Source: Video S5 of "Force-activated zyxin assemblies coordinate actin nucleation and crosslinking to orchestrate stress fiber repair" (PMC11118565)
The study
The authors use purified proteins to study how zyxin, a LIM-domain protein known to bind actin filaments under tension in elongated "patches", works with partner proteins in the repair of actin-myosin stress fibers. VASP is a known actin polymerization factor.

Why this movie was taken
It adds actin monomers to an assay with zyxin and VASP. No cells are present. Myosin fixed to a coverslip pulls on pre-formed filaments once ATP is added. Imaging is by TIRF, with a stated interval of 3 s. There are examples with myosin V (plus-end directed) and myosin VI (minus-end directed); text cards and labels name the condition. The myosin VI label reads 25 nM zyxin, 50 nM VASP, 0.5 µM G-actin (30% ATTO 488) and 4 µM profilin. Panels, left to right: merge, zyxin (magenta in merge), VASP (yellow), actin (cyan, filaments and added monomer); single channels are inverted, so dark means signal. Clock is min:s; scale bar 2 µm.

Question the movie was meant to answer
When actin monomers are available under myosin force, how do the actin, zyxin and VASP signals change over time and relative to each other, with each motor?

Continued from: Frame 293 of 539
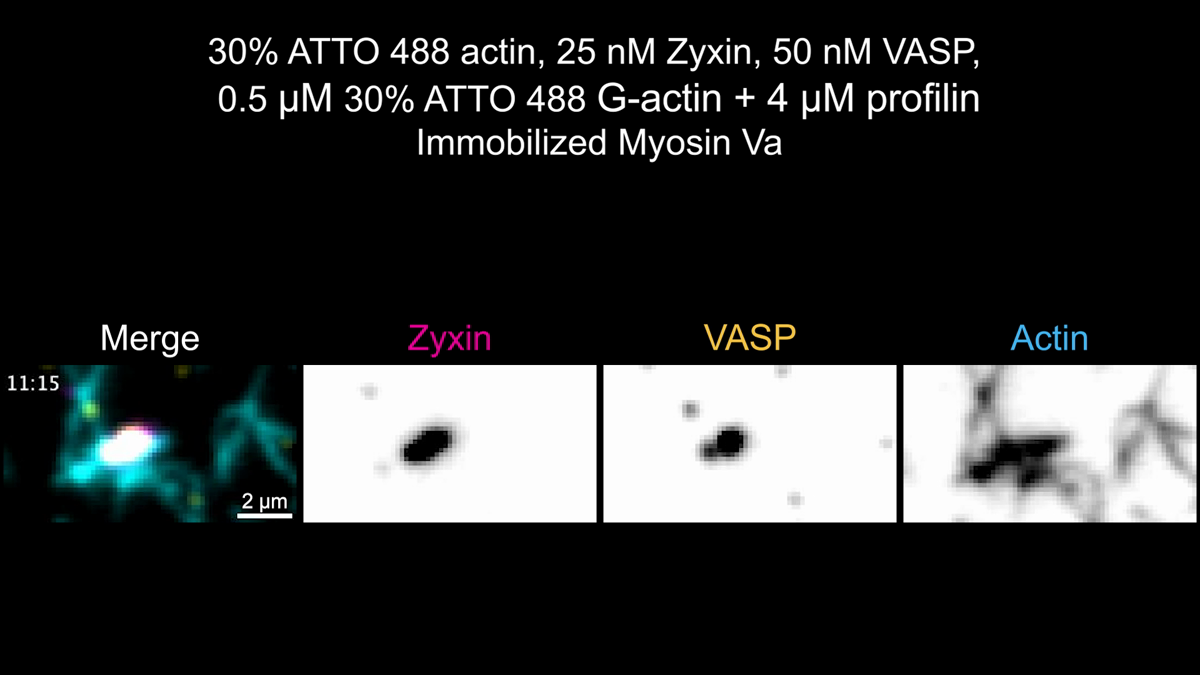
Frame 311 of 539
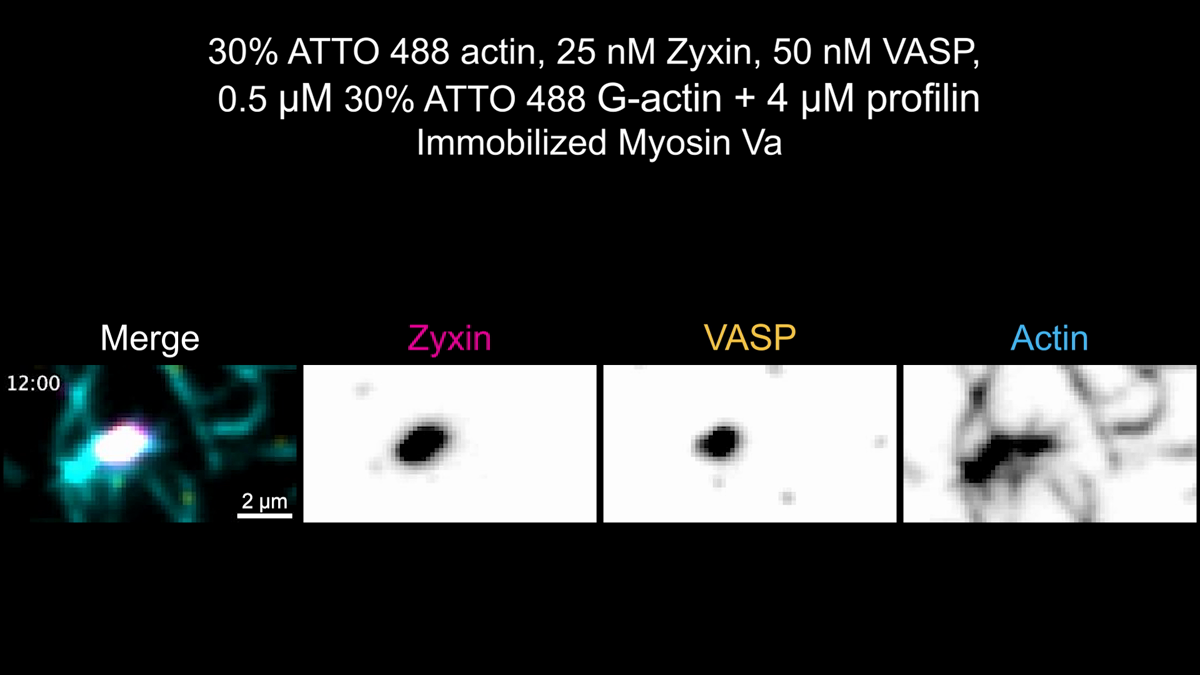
The zyxin–VASP patch holds both its size and its dense actin, so the storing state persists, now with small signs of renewed outgrowth. Short stubs spread from the lower side, and from 11:45 a spike well under 1 µm long stands on the upper edge and is still there at 12:00. These could be new filaments that VASP is elongating, or the ends of older ones splaying from the bundle. At 12:00 the dense band toward the neighbouring focus also thickens.

The most striking arm is probably not growth. A straight filament more than 4 µm long joins the patch's far tip at 11:27, 3 s after no such connection was visible. It bends by 11:36, fades at 11:39, links to the patch again at 11:42 and is lost by 11:48. That is far too fast for elongation, so an existing filament probably settled onto the surface or swept in, was held loosely at the patch, and then let go. Distant filaments keep bending and rearranging, so myosin V is still active.

Zyxin barely changes. VASP's side lobe blends into its main focus, while a VASP spot on the neighbouring bundle vanishes between 11:15 and 11:24, consistent with zyxin helping to retain VASP in the patch.

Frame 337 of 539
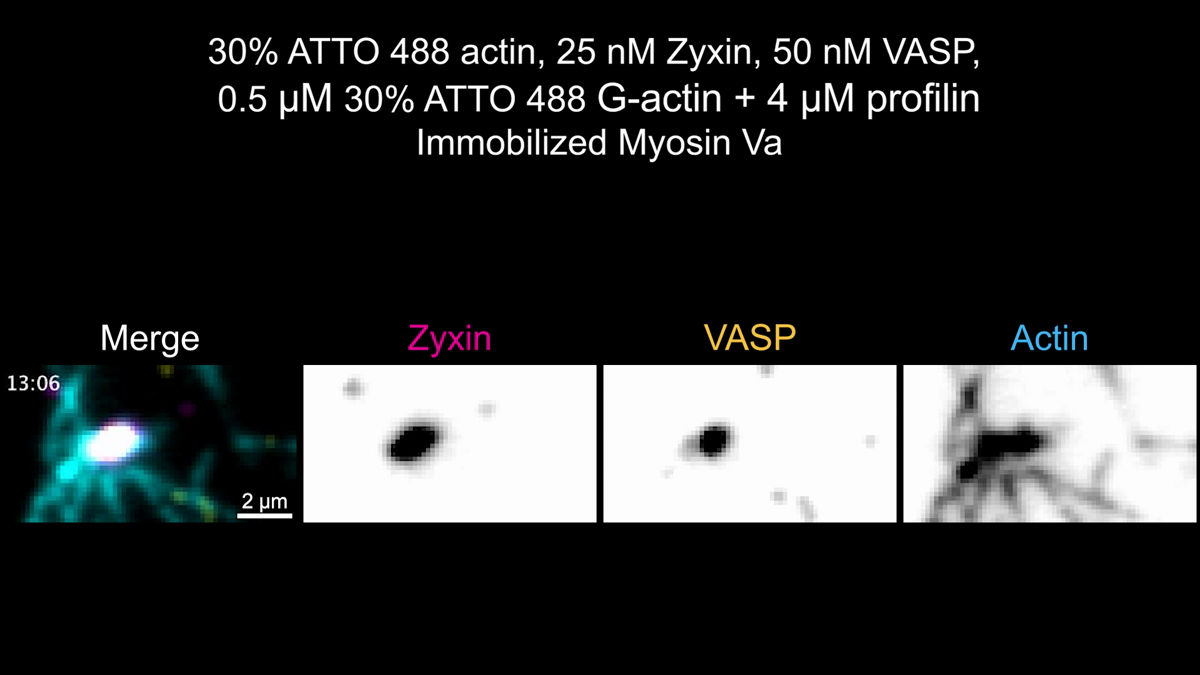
The zyxin–VASP patch resumes sending out arms while keeping its store of actin. The lower-side stubs have become longer filaments by 12:42, and by 13:06 several arms, about 1–2 µm long, fan out from beneath the patch and the adjoining focus. VASP-driven assembly with myosin V pulling would explain this, but some arms root in the focus, where zyxin is sparse, so splaying or captured filaments probably contribute. The upper spike stays under about 1 µm through at least 12:54, arguing against steady outgrowth there.

The dense band to the focus thins and nearly parts by 12:33, then partly refills by 13:06, while actin over the patch stays dense. The patch therefore retains its actin even as motors rearrange the link.

Nearby filaments gather into a dense knot by 12:24, apparently shift outward by 12:54 and disperse by 13:06. The knot gains no comparable zyxin or VASP patch, so actin crowding alone is not enough to build one. Zyxin stays steady; VASP's side lobe only fluctuates.

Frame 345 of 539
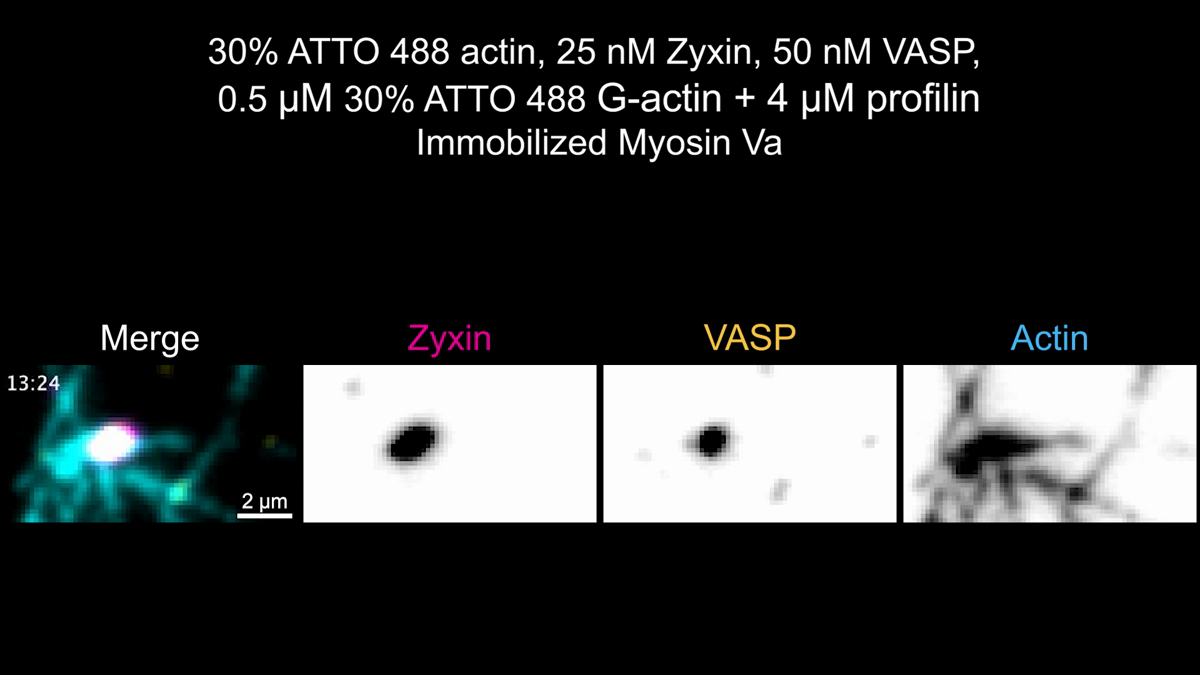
The zyxin–VASP patch gains a transient-looking arm at its far tip while its dense actin persists. The tip is only a blunt taper through 13:21, yet at 13:24 an arm reaches about 1.5 µm further. Covering that distance within one 3 s interval means at least 0.5 µm/s, several times the advance of earlier arms and far too fast for elongation in 0.5 µM actin. A filament settling onto the surface or sweeping in fits best, with myosin V sliding out filament already stored in the patch as the alternative. VASP-driven assembly may have made some of that actin earlier, but this arm does not show it.

The link to the neighbouring focus, nearly parted earlier, has thickened again by 13:18. A lower arm meets a filament from outside, and actin becomes dense at their junction by 13:24. A VASP spot lies there at 13:12 without detectable zyxin, so VASP may crosslink filaments there, although crossing alone could also concentrate actin.

Zyxin in the main patch is steady; weak zyxin beneath it at 13:12–13:15 fades by 13:24, suggesting that binding on the arms is brief.

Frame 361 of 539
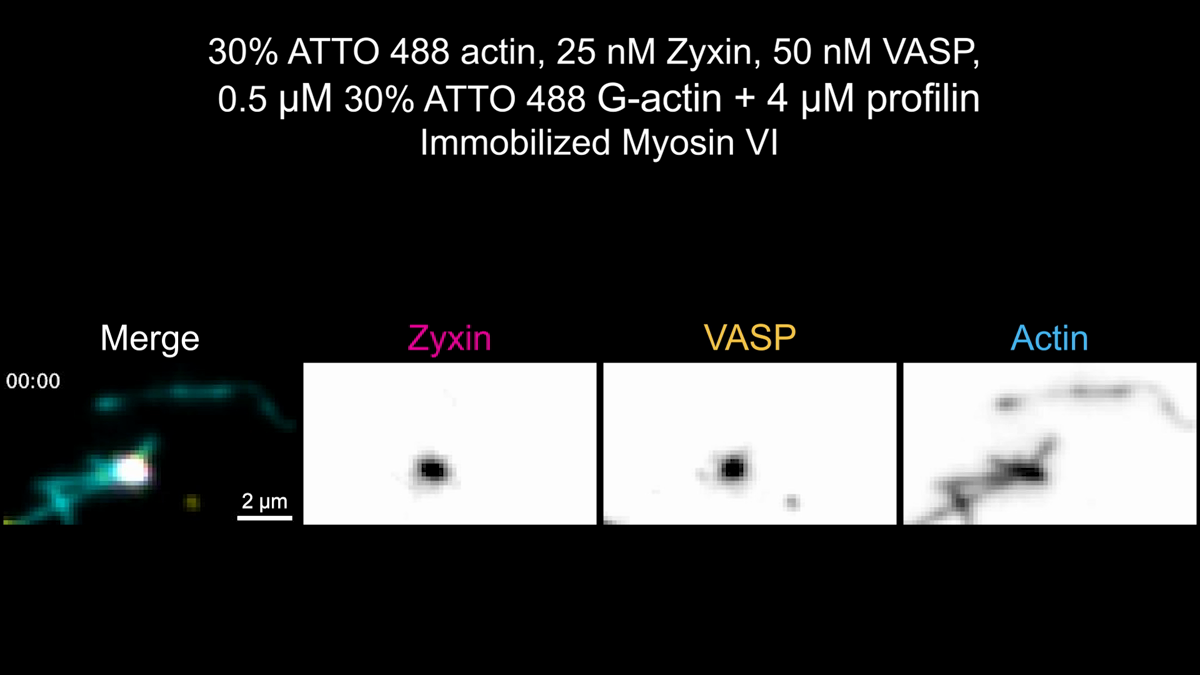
The experiment now starts afresh with myosin VI, and again a compact zyxin–VASP patch, about 1 µm across, is present at 00:00, so its assembly order is unknown. A patch therefore exists with either motor direction, as expected if zyxin responds to strain rather than to the direction of sliding. It sits near the end of a branched actin bundle, with a stub of roughly 1 µm projecting from it. Unlike the first myosin V patch, this one overlies the densest actin. The separate long filament nearby has no comparable patch, and VASP again forms a spot off the filaments.

Myosin VI should drive filaments barbed end first. If VASP holds growing barbed ends in the patch, the motors would push those filaments inward, favouring buckling or actin build-up; filaments with barbed ends outward could still be pulled away. Steady arm release here would challenge my simple barbed-end-anchored model. One time point cannot show growth.

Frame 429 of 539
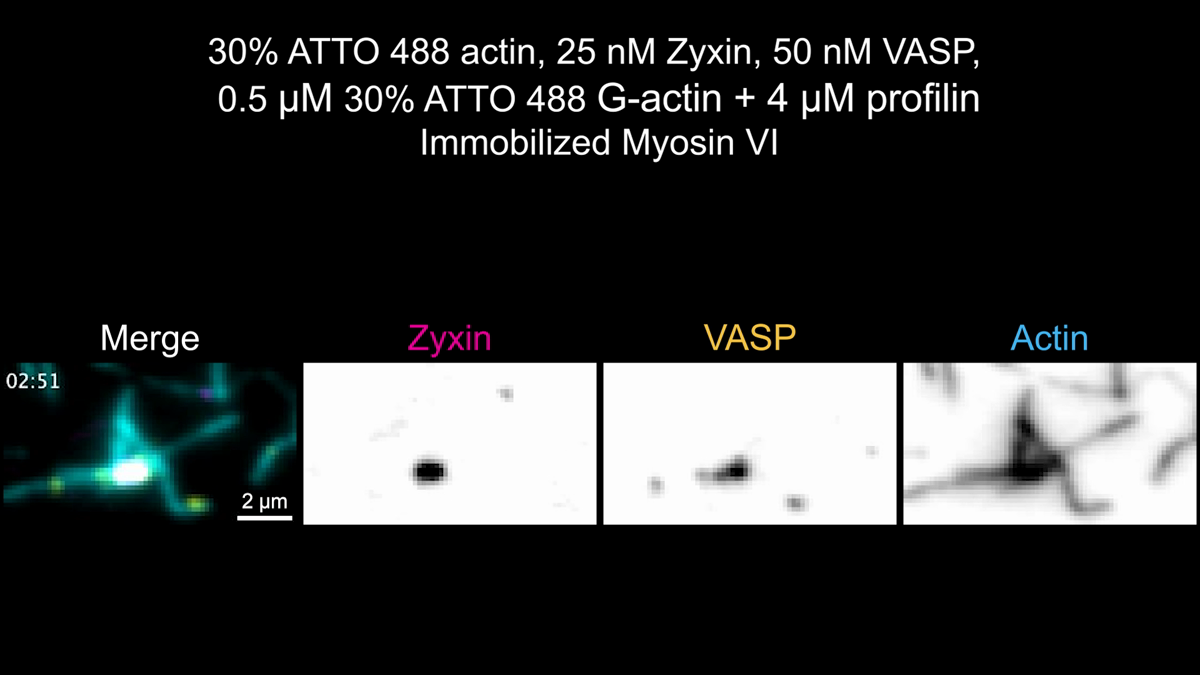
With myosin VI the zyxin–VASP patch also gains and loses arms, so my simple model, with barbed ends always held in the patch, looks insufficient. The longest arm appears at 00:18–00:21 already about 3 µm long, as actin in the patch jumps, so it probably glided or settled in rather than grew. It continues out of the field by 00:57 and separates by 01:12 as the patch's actin thins. Myosin VI should pull such arms away barbed end first, leaving their sides or pointed ends crosslinked in the patch until they slip.

VASP spreads along another arm, from about 1 µm to over 2 µm out by 01:24, possibly carried with filament. That stretch of VASP is gone by 01:39, when the arm has been replaced by another.

Actin then reloads, stepping up at 01:36 and rising to about 02:10. Zyxin moves the other way: its area falls from about 1.0 µm² at 01:48 to 0.55 by 02:24, while an off-filament VASP spot stays steady, so lost focus is unlikely. Captured actin may carry little strain. VASP fluctuates. A hooked arm at 02:45 and a tall wedge at 02:48 each appear within 3 s, again as existing filaments arriving. A weak zyxin spot flickers on an arm junction from 02:21.

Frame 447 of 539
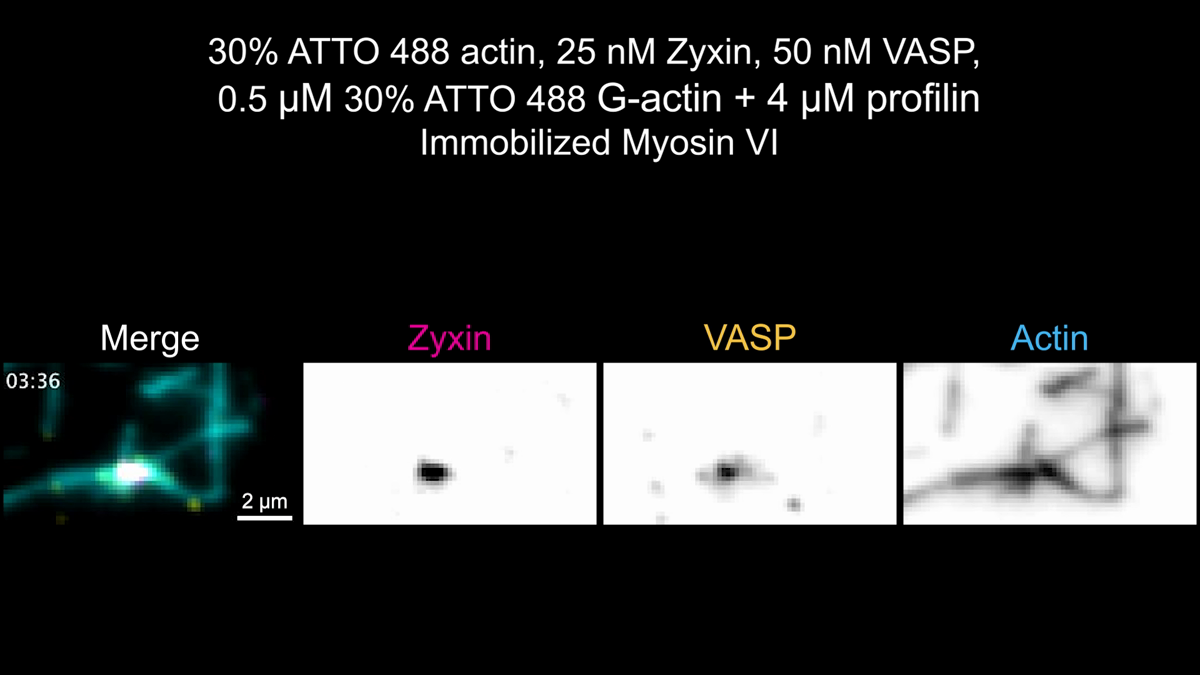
The zyxin–VASP patch discharges its dense wedge of actin while an attached arm keeps lengthening. From 02:57 the wedge opens into a loop, and at 03:12 a thin arc joins its apex to a neighbouring filament. By 03:21 only a stub of about 1 µm remains, with a separate actin segment beyond it that probably came from the wedge, bending and shortening into a dense rod by 03:36. Myosin VI pulling on the connected filaments would explain this abrupt release.

Meanwhile the hooked lower arm turns and advances about 2 µm between 03:06 and 03:27, near 0.1 µm/s, until it meets another arm and closes a loop. Its base stays at the patch, so length is probably fed from there or from stored filament. The VASP spot at its bend was on the surface from the start of this recording, before any actin reached it, so the arm was probably caught or deflected there rather than bringing VASP with it. No VASP marks the advancing tip, so tip growth by concentrated VASP looks unlikely.

Zyxin stays at roughly half its early area, little changed by the discharge, while VASP is weaker at 03:36. The small zyxin spot at the filament junction flickers, suggesting brief binding.

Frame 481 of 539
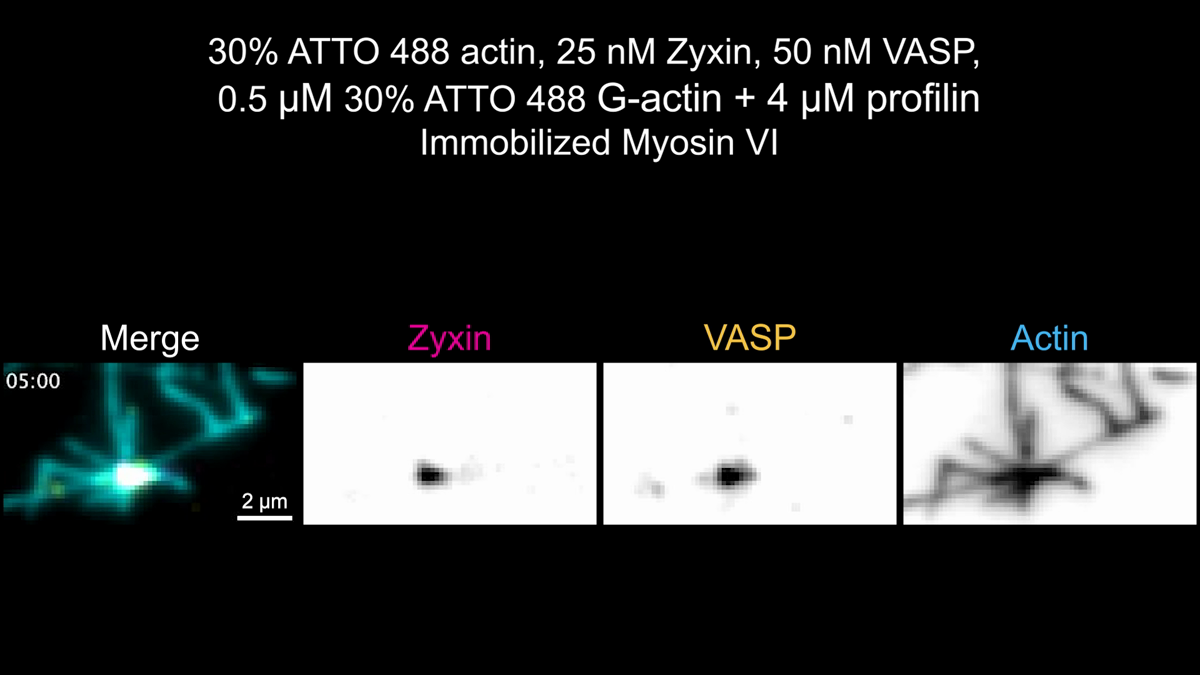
The myosin VI patch now gathers filaments as well as sending them out. A separate gliding filament reaches the left-hand arms by 04:03 and becomes part of the aster, its outer portion straightening and shortening through 05:00. A second enters from above at 04:33 and has joined the upper stub by 04:45. Because myosin VI drives filaments barbed end first, these arrivals probably carry barbed ends into VASP, where crosslinking could trap them and elongation could continue. Capture therefore explains some arms directly, so not every arm seen here is newly assembled.

Actin over the patch is denser by 05:00, but bundling and new assembly cannot be separated. Meanwhile the loop opens between 04:03 and 04:18. The severed filament's trailing end then retreats more than 2 µm by 04:54, near 0.07 µm/s, as expected for gliding, while the arm left on the patch hardly lengthens.

Zyxin recovers from about 0.6 to 0.9 µm² between 03:36 and 04:48, beginning before the first filament joins, and is smaller again by 05:00 as actin peaks. Its amount therefore follows neither the captured arms nor total actin, and may depend on how tension is shared among them. VASP is stronger at 04:57 than at 04:33.

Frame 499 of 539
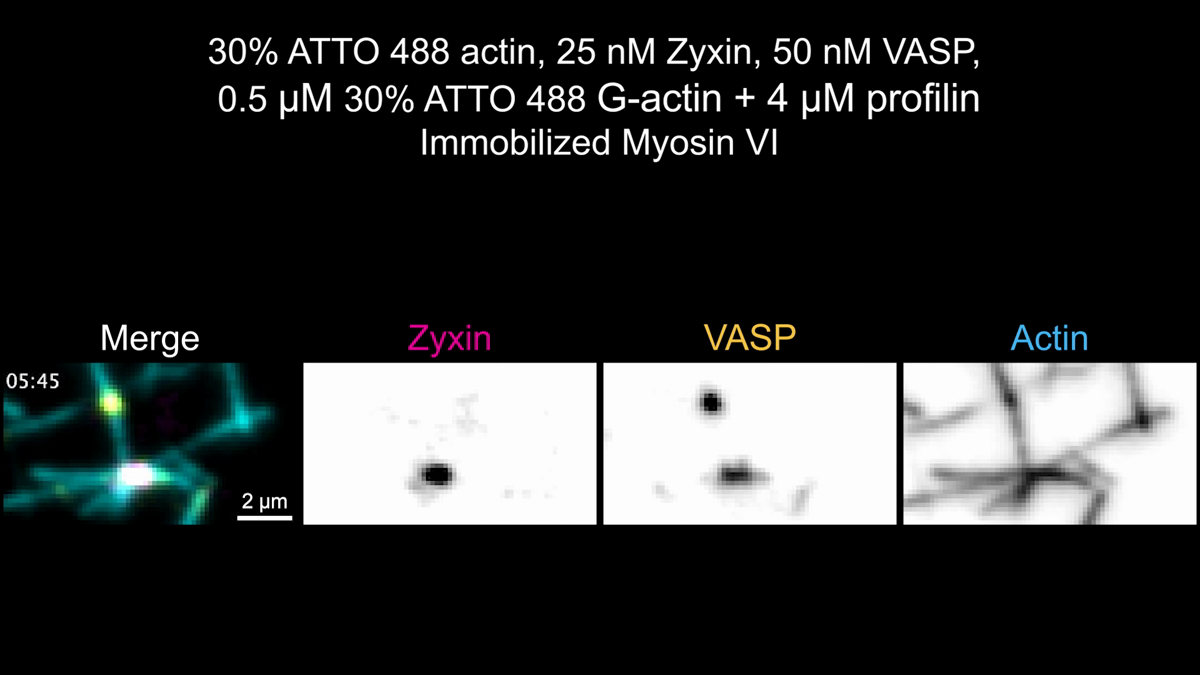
The myosin VI patch loses its upper connection and regains it through a filament that arrives carrying its own VASP. The earlier captured filament kinks near the patch at 05:06, as expected if motors push a trapped barbed end inward. By 05:12 it has parted, leaving a stub about 2 µm long.

A bright VASP cluster then appears at the field edge at 05:12, advances about 1.3 µm between 05:15 and 05:18 with actin trailing behind it, and stays almost still once it meets the stub. Because myosin VI drives filaments barbed end first, this is probably VASP on a leading barbed end, crosslinking on contact. A step of about 0.4 µm/s means transport or a sudden swing, not elongation. The cluster carries no detectable zyxin, so VASP can gather on actin without it.

Below the patch, an incoming filament joins an arched arm by 05:30, and weak VASP lines it at 05:45. Meanwhile the patch's dense actin spreads into thinner arms. Zyxin has shrunk to about half its area at 04:48 by 05:24 and stays small, so the patch loses zyxin as well as actin, while VASP only fluctuates. Less shared load on the parted connection could explain this, but nothing here reports tension.

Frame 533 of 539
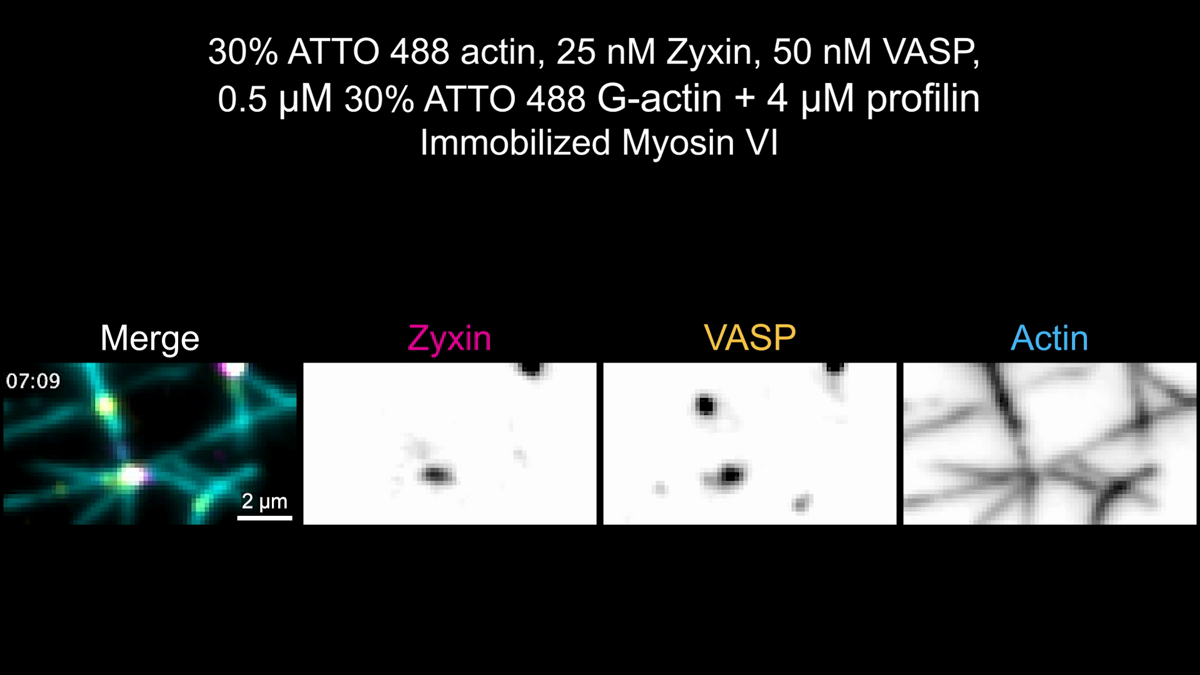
The original zyxin–VASP patch has spent much of its stored actin but still anchors the aster. Dense actin over it thins into separate arms by 06:12, and a spike of about 1–1.5 µm stands on it at 06:27 but is gone by 06:42, too brief to separate growth from a filament swinging past. As the actin disperses, zyxin grows from about 0.5 to 0.8 µm² between 06:00 and 06:18 while VASP shrinks to its smallest. Zyxin therefore does not need the dense actin, and may favour fewer filaments that each carry more load. VASP recovers briefly at 06:54 without matching actin reloading, so more VASP does not guarantee visible assembly.

Zyxin then declines unevenly and is faint at 07:06–07:09 while VASP persists, so the two do not track one to one.

A second zyxin–VASP patch appears at the field edge on a filament. Its zyxin is visible at 07:00 and its VASP by 07:03–07:06, which fits zyxin first, though it may have been carried in already assembled. On the upper link, another VASP cluster comes beside the stationary one by 06:54, without zyxin, and the link's actin is denser by 07:09. Arriving filaments bundled by VASP would explain this.

